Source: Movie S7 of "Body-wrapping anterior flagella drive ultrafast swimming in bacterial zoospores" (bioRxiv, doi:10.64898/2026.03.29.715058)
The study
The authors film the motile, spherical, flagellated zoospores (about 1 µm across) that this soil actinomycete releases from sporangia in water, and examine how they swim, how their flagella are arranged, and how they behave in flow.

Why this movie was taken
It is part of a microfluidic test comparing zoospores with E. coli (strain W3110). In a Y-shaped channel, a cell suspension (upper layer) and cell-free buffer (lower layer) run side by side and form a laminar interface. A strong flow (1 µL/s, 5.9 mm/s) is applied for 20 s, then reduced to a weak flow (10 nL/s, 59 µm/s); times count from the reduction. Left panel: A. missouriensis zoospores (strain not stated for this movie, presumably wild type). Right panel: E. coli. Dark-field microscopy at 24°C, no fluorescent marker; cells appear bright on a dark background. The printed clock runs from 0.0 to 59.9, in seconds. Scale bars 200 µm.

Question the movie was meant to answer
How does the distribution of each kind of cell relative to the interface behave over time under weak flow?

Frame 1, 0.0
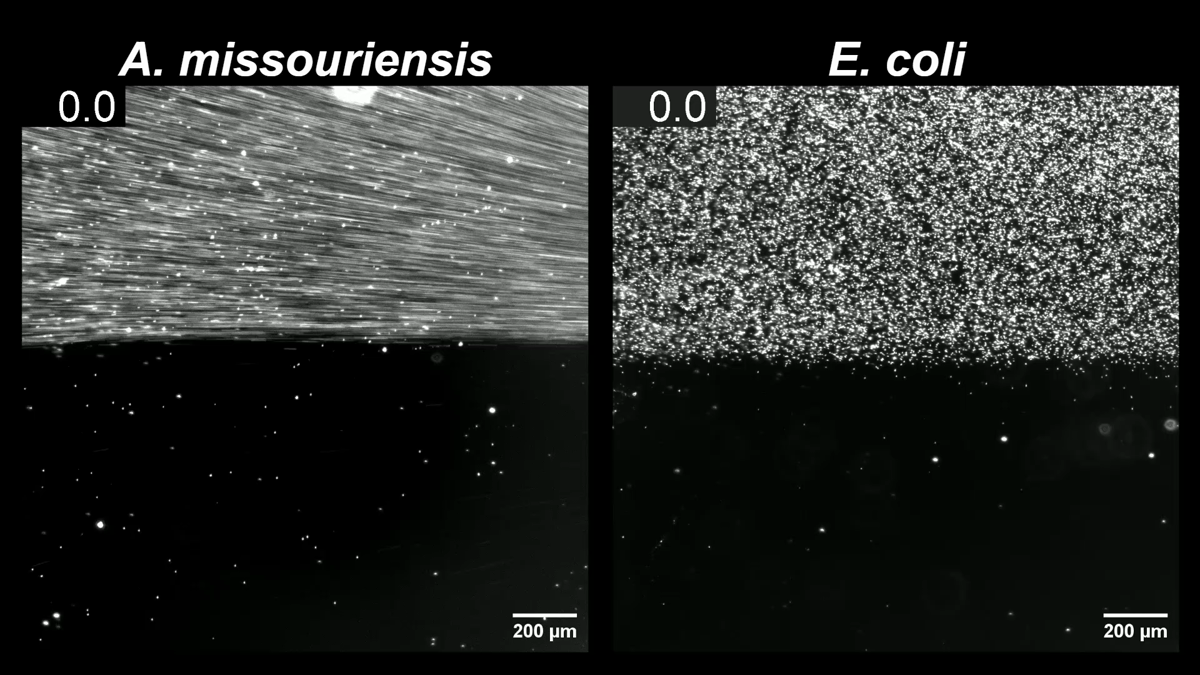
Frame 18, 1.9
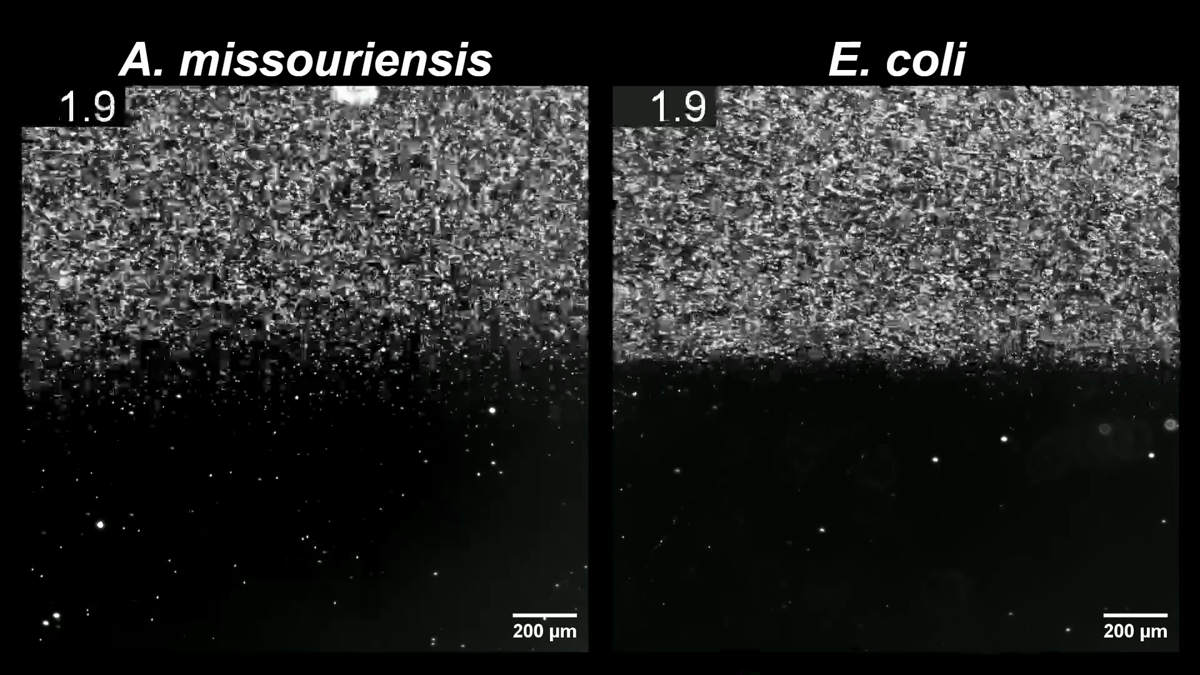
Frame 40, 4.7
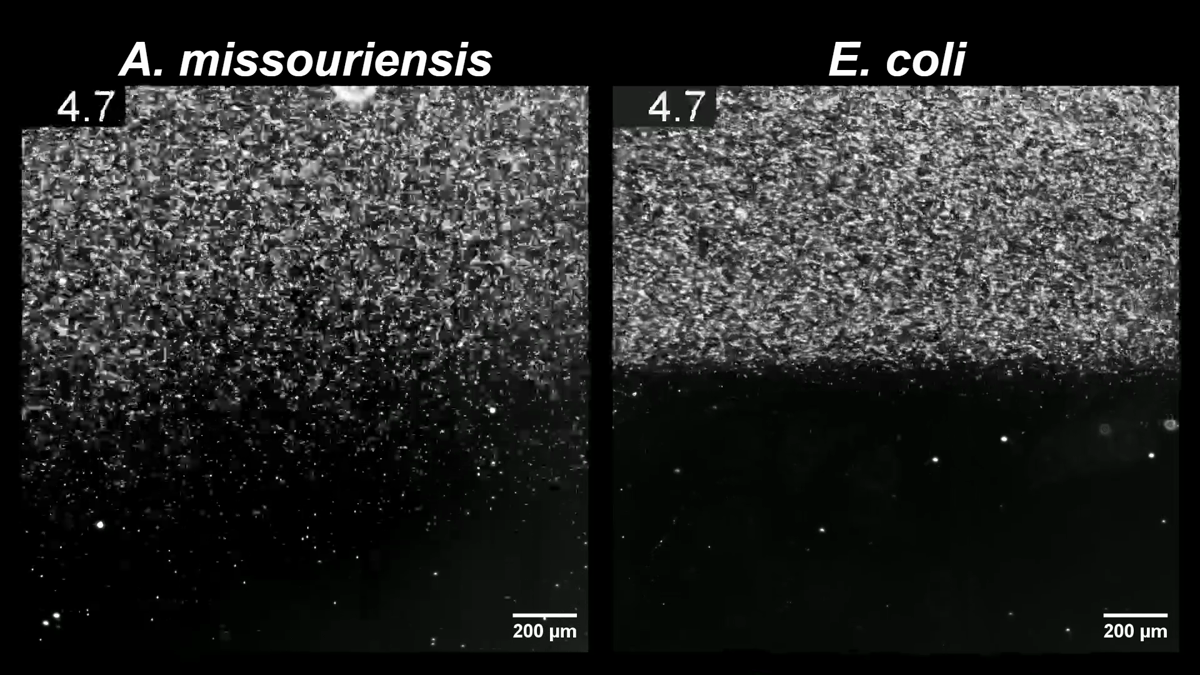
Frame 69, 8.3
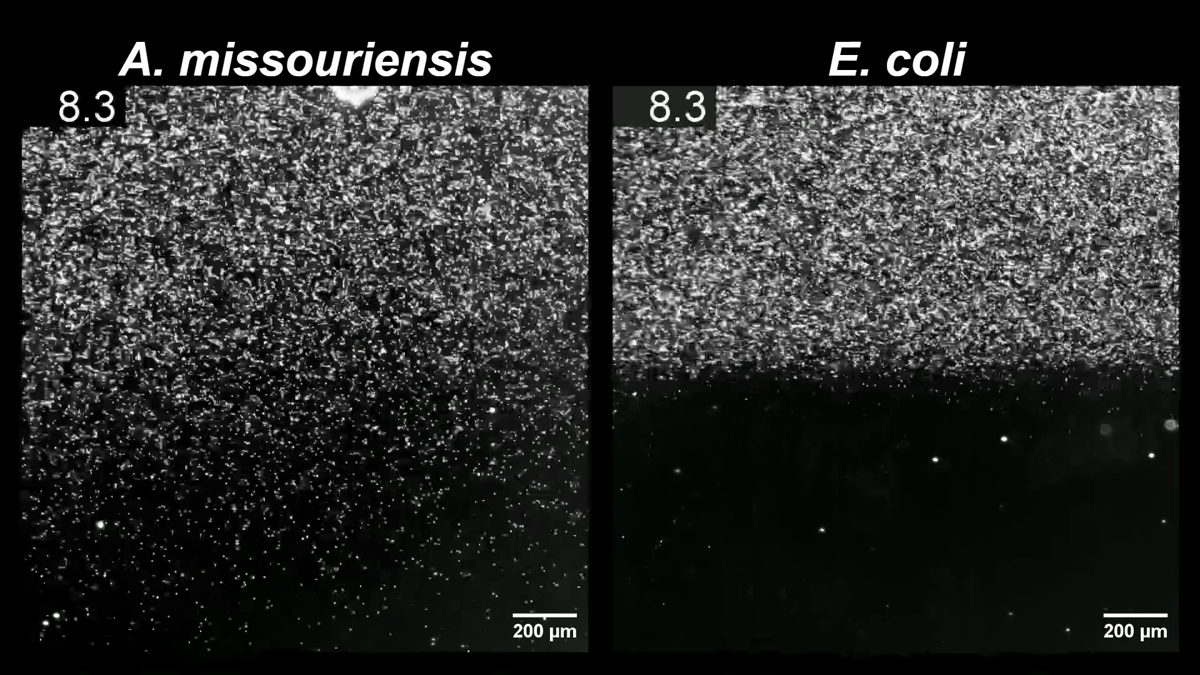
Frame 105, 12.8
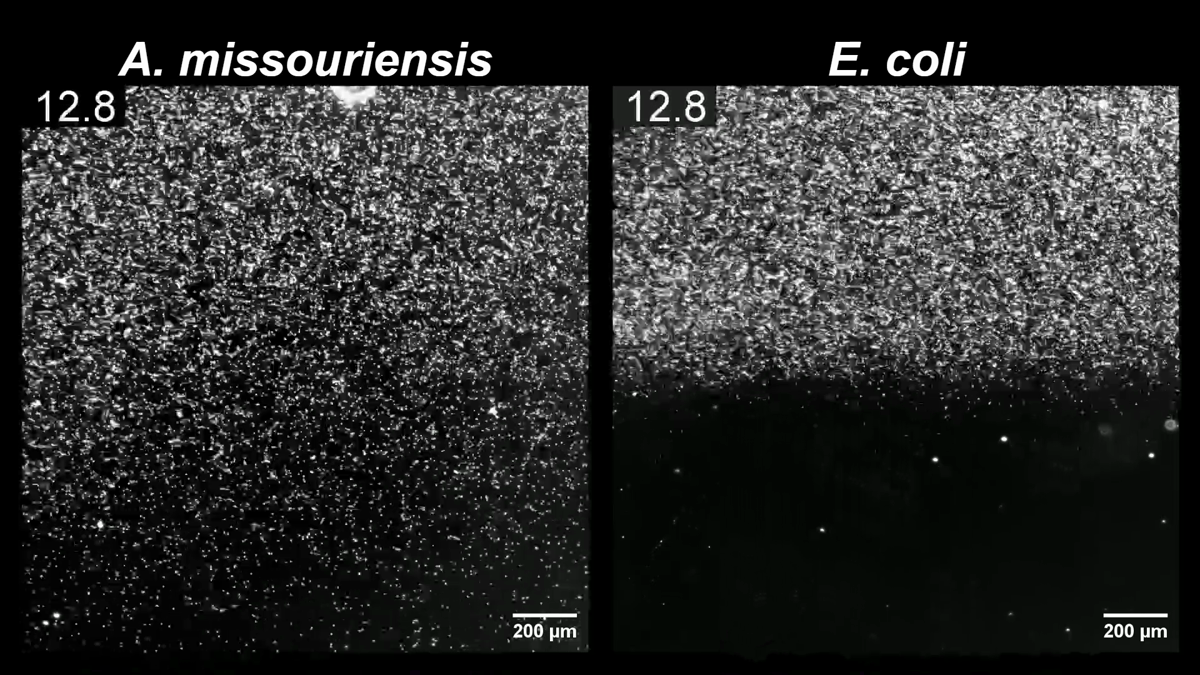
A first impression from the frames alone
The leading zoospores cross about 1 mm of buffer in near proportion to time, with no diffusive slowing. Frames: zoospores meet the buffer at a sharp edge at 0.0 s. Leaders lie about 250-300 µm out at 1.9 s, 600-650 µm at 4.7 s and about 1,000 µm by about 7 s, while the source layer thins. Over the same time E. coli forms only a fringe of about 100-150 µm. Established: a passive 1 µm particle would diffuse only a few µm. Inference: zoospores escape a slow stream by very fast swimming, and at least a subset keeps net direction for seconds. That is surprising for cells said to turn abruptly and often. The front may simply select the fastest and straightest cells, or zoospores crossing the interface may turn less. Chemical or oxygen guidance toward fresh buffer would look the same at this stage.

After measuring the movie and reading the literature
Zoospore front crosses buffer at near-steady speed
In one movie, the sparse leading edge of Actinoplanes zoospores crosses almost a millimetre of clean buffer at a nearly steady 140-160 micrometres per second after the flow is slowed, which a model of fast swimming with occasional random turns reproduces without any guidance, although no single cell was followed across.

No crossing cell was tracked for more than a fraction of a second in the outward direction, and this assay has no non-motile, chemotaxis-mutant or spent-medium control. What follows therefore separates a measured front from an inferred cause, in one panel of one movie.

Measured. When flow is reduced, zoospores enter clean buffer as a sparse front that advances almost in proportion to time: 268 µm at 2 s, 596 µm at 4 s and 946 µm at 7 s, where the field ends. Front speed was 157 µm/s early and 139 µm/s later; the fitted exponent was 0.91, though t^0.75 fits nearly as well as a straight line. Two corrections to the first reader matter. Fast-flow streaks persist to about 0.7-0.9 s, so clock zero is not the start. And only the extreme tip fails to slow: denser contours follow exponents of 0.6-0.7. E. coli's 10% line moved only from 31 to 78 µm by 8.5 s.

Inferred. Unguided swimming with finite persistence is sufficient. A random-turn model fits the profile series better than diffusion (rms 0.020-0.031 against 0.044), and about 135 µm/s with 2-3 s persistence also gives the tip exponent, whereas 269 µm/s with short runs does not. Guidance is unnecessary but not excluded. Bulk transverse flow would shift the edge rather than stretch the tail, but flow decayed slowly, so a small early part is possible.

Direct single-cell evidence does not confirm this. Of 33 moving tip tracks 26 went outward, but at a median 49 µm/s outward, and the two longest made almost no outward progress. The outward displacement excess is no larger than the right-left control allows. E. coli's invaded signal also grows nearly linearly, so that measure is not specific to fast swimming.

The apparent conflict with frequent turning is mostly a change of condition. The paper saw it in 500-fold diluted cells at about 41 µm/s, and says dense cells favour persistent motion. In Movie S8, 8 moving wild-type tracks gave about 100 µm rms in 5 s. Such cells cannot reproduce the profiles, although the fastest of them, swimming straight, would approach the tip. Hence the idea that cells keep dense-type motility after crossing is only a suggestion.

The paper reports the rapid crossing, models it as diffusion and excludes the initial transient. Ballistic-then-random motion of swimmers is textbook. This is a new case of a known kind. Decisive tests: track sparse labelled zoospores across the interface, and repeat with Δche1-2 cells, paralysed cells and cell-free spent medium.

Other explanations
1. Chemical or oxygen guidance, or fewer turns on entering buffer (~15%): not required by the fit, not excluded; untested in this assay.
2. Transverse flow as main cause (~5%): flow decays over ~10 s. Upper-layer texture drift is downward, 48 µm/s at 1.5-2.2 s falling to 15 by 3.7-6.2 s (contaminated by swimming). E. coli shows 25 falling to 11 µm/s while its boundary hardly moves. Bulk flow would shift the edge; here the half-height line stays while the tail spreads. A small early contribution is possible.
3. Ordinary diffusion seen at a low threshold (~8%): disfavoured at the tip, but denser contours come close to it.
4. Display, crowding or compression effects on faint contours (~7%): they could alter the exponent; brightness may not be proportional to density.
5. Dilute-type wild-type motility (~41 µm/s): profile misfit (rms 0.119-0.136 at 3 s persistence, 0.075-0.106 almost without turns). However, its fastest cells alone reach 620-700 µm after 6 s at the lowest threshold, so the tip by itself is weak evidence against it.

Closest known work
Nearest, opened: the source preprint, same assay and qualitative persistence; it treats the spread as diffusion. Left as new: the front position and exponent, and a random-turn fit.
PMC6534614 (passages read): states that swimmers move ballistically at short times and randomly later; E. coli in light patterns, no invasion front.
PMC7010408 (passages read): fast spherical magnetotactic cocci, 100-500 µm/s; single-cell tracks, no interface spreading.
PMC3569393 (passages read): A. missouriensis zoospores are chemotactic; no swimming front.
PMC3067456 (tried, not in the open collection): earlier A. missouriensis flagella paper.
PMC10742922, PMC10969370 (search openings only): theory of finite-speed and hyper-ballistic spreading.

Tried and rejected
Linking tip cells: 33 moving tracks of ≥5 points, too sparse and slow-biased for turn rates. Displacement maps: background gradient swamped means. Sector differences: right-left null as large as the outward signal, so dropped as support. Total invaded signal: exponent 1.0-1.2 at 1.5-4 s depending on assumed start, 0.82-0.87 later, but E. coli also gives 0.92-0.97, probably interface drift, so dropped as proof of ballistic motion. Upper-layer speeds and slowing of cells in buffer: not separable from crowding. Second-moment slope gives D ~7,700 µm²/s for this movie; profile fits prefer 13,000-16,000. For an error-function profile the one-sided moment should grow as 4/3 Dt (derivation), so the published D may be low; this assumes brightness is proportional to density.

